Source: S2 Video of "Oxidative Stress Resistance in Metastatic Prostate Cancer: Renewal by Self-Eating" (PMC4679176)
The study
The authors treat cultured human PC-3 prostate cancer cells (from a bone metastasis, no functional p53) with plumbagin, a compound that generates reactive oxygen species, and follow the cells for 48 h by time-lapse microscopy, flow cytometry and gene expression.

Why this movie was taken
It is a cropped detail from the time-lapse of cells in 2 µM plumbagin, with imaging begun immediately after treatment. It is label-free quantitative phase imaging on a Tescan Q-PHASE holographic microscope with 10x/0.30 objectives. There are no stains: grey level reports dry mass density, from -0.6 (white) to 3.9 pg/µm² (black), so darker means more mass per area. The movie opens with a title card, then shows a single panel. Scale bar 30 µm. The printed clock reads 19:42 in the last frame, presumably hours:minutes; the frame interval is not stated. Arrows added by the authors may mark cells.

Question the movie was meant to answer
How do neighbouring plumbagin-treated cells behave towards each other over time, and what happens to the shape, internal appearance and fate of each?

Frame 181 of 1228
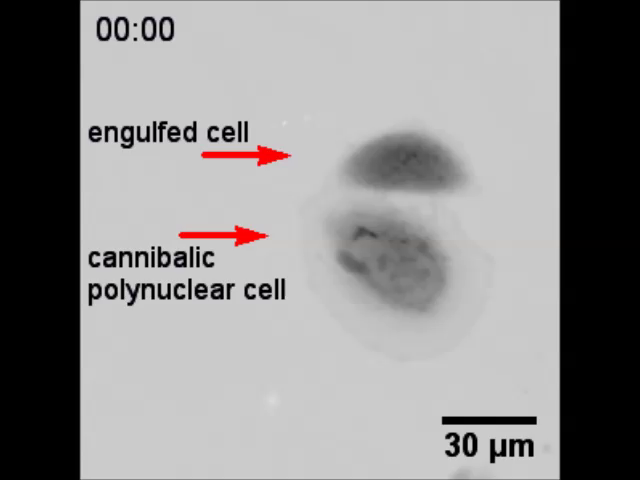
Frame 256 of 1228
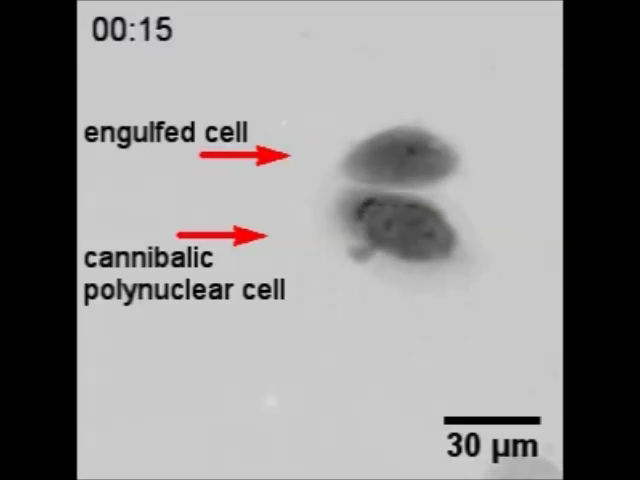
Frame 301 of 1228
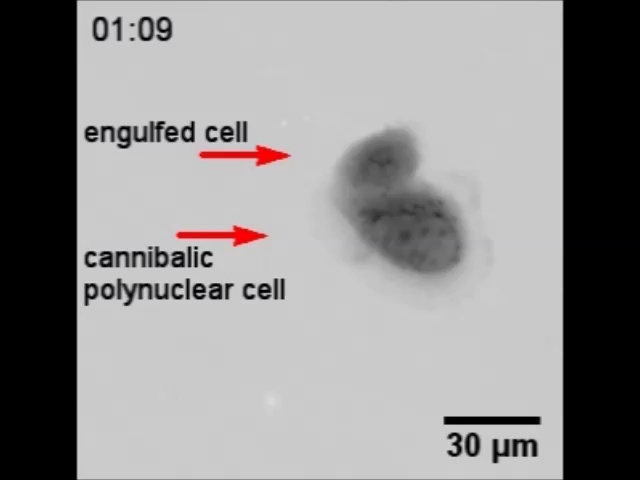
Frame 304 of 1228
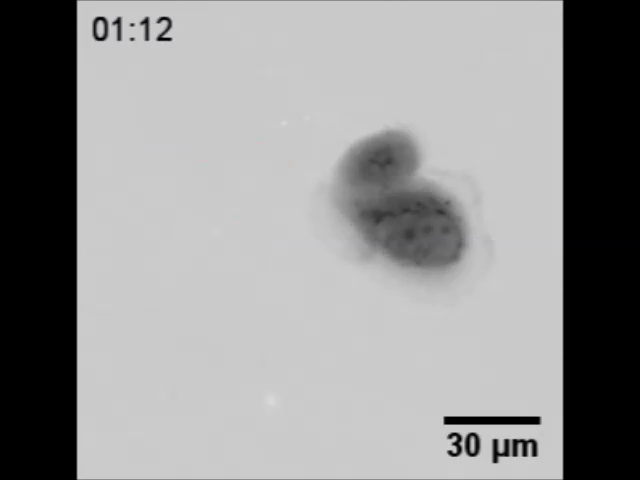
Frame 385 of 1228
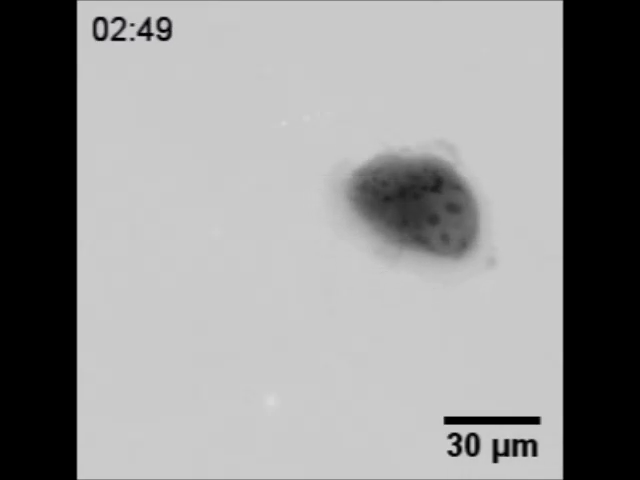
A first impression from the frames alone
No net dry-mass growth of the pair for about nine hours, which may be growth arrest and not just mass conservation. From the notes: the summed dry mass stays within a few percent from 00:00 to about 09:12. The notes use this only to show that darkening is compaction. Established: cycling cells accumulate dry mass; with a doubling time of roughly one to two days, exponential growth would add about 14-30% in nine hours. Inference: biosynthesis may be stalled or balanced by breakdown from the first hours in plumbagin, before and throughout engulfment. That is a quantitative stress readout that needs no label. Clipping at the dark end of the scale could hide some gain after compaction, so the early spread period is the cleanest test.

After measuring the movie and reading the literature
Engulfing cell pair barely grows for nine hours
Two drug-treated cancer cells, one swallowing the other, gained only about 3 percent in total mass over nine hours while most untreated cells gained about 2 percent per hour, but several other cells in the same drug grew at near-normal rates, so the drug does not simply switch growth off.

What could not be tested comes first. No untreated engulfing pair exists in these movies, nothing measures synthesis, the two cells cannot be weighed apart once they overlap, and the clock's zero is not confirmed as drug addition. Any cause of the flat mass is therefore inferred.

The observation itself holds, for one pair. Weighed with the movie's own colour bar, it goes from about 1,900-1,920 pg to 1,964 pg in 9.3 h. The slope of +0.35 %/h is no larger than the calibration and background error. Clipping is negligible until frame 706. The masses I obtain in S1 are close to the authors' Fig 4B. The pair is not perfectly flat: its first three hours rise at 0.9 %/h, during compaction, and only then does it level off.

The control the first reader lacked is S5. Eleven of about 13 untreated cells grow faster than the pair, with a median of 2.3 %/h; two do not. Nine hours at the untreated rate would add about 20 %, which would be plain. Treated cells in S1 are slower overall (about 8 cells, median 0.3 %/h, p = 0.016), but from one field per condition, with dying cells included and rates partly dependent on cell shape.

Uniform growth arrest is contradicted. Three of 8 treated cells gain 1.6-1.8 %/h, and among long tracks the treated and untreated medians nearly coincide (1.57 and 1.79 %/h). Fig 4B shows a treated cell gaining about a fifth. In S3 the pair is flat for 12 h while its partner dies; the survivor then gains 17 % in 9 h, although its footprint shrinks slightly, and the gain remains after adjusting for area. Low net growth is thus a property of this pair at this stage. Slowed synthesis and synthesis balanced by breakdown both fit.

The paper reports no division under plumbagin and plots mass for a different pair. In Figs 1-6 and the text passages I found no mass curve for this pair and no growth-rate comparison. Dry-mass growth rate as an early and heterogeneous drug readout is established (PMC3928317; PMC9360018). This is a new example of a known kind. The one lead is the pause and later regrowth in S3: one pair, to be tested with raw, unclipped phase data, more pairs and untreated engulfments.

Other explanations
1. Balance: host synthesis offset by degradation of the partner. For: the authors describe digestion and later vacuolation; in S3 the flat phase also coincides with a dying partner, and growth follows. Against: digested material kept inside the outline still counts as mass, so it must be respired or exported. Not testable from total mass. Likelihood 0.3 as main cause.
2. Measurement artefact. For: the trend is within background and grey-map error, and mass tracks footprint (r = -0.85). Against: little clipping before frame 706; the same method finds 2 %/h in controls and reproduces Fig 4B. Likelihood that it hides a normal 20 % gain: 0.05.
3. Slow growth of this large polynuclear pair regardless of drug. For: 2 of 13 untreated cells also fail to grow. Against: 11 of 13 do. No untreated polynuclear pair exists to test it. Likelihood 0.15.
4. Drug-wide growth arrest. Contradicted: 3 of 8 treated S1 cells and the S3 survivor grow, as does a Fig 4B cell. Likelihood as a general rule under 0.05.

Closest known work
Nearest: PMC4679176 (source, opened): same cells, drug and instrument; plots mass for one entotic treated pair and reports no division. Left as new: mass of the cannibal pair, and a small treated-versus-untreated comparison.
PMC9360018 (opened, passages): phase imaging of breast cancer cells; specific growth rate as drug response, with cytostatic, mass-losing and heterogeneous single cells. Same readout, other cells and drugs, no engulfment in what I read.
PMC3928317 (opened, passages): dry-mass growth rate of MCF-7 clusters separates drug groups within about 5 h of adding ICI. Same principle, no engulfment in what I read.
PMC8303735, PMC8870653 (not opened; search openings): dry-mass monitoring in culture and for toxicity.
PMC7590591 (not opened): plumbagin and PI3K/AKT/mTOR in bladder cancer; a lead only.
One search for mass of cell-in-cell pairs gave no direct match.

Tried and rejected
Fixed-box integration in S2 (label text adds mass). Linear grey scale (background would be about 0.3 pg/µm²; slope reverses). The fall after frame 706 (clipped). Splitting host and partner after about 1 h: partner 769 to 522 pg as host 1,149 to 1,399 pg is overlap and border shift, not proven transfer. S4 (edge, rupture, gaps). The per-track p = 0.001 (same cell counted more than once; replaced by per-cell p = 0.016). Connected-object tracking alone in S5 (4 tracks). Three constant, fully clipped tracks that are text or scale bar (removed). S5's +9.7 %/h track is shape-linked and probably a rounding or overlap artefact; medians are used so it carries little weight. Opposite shape dependence of mass (mass versus area slope r = -0.7 in S5, +0.7 in S1) shows that single-track rates are partly shape-dependent.

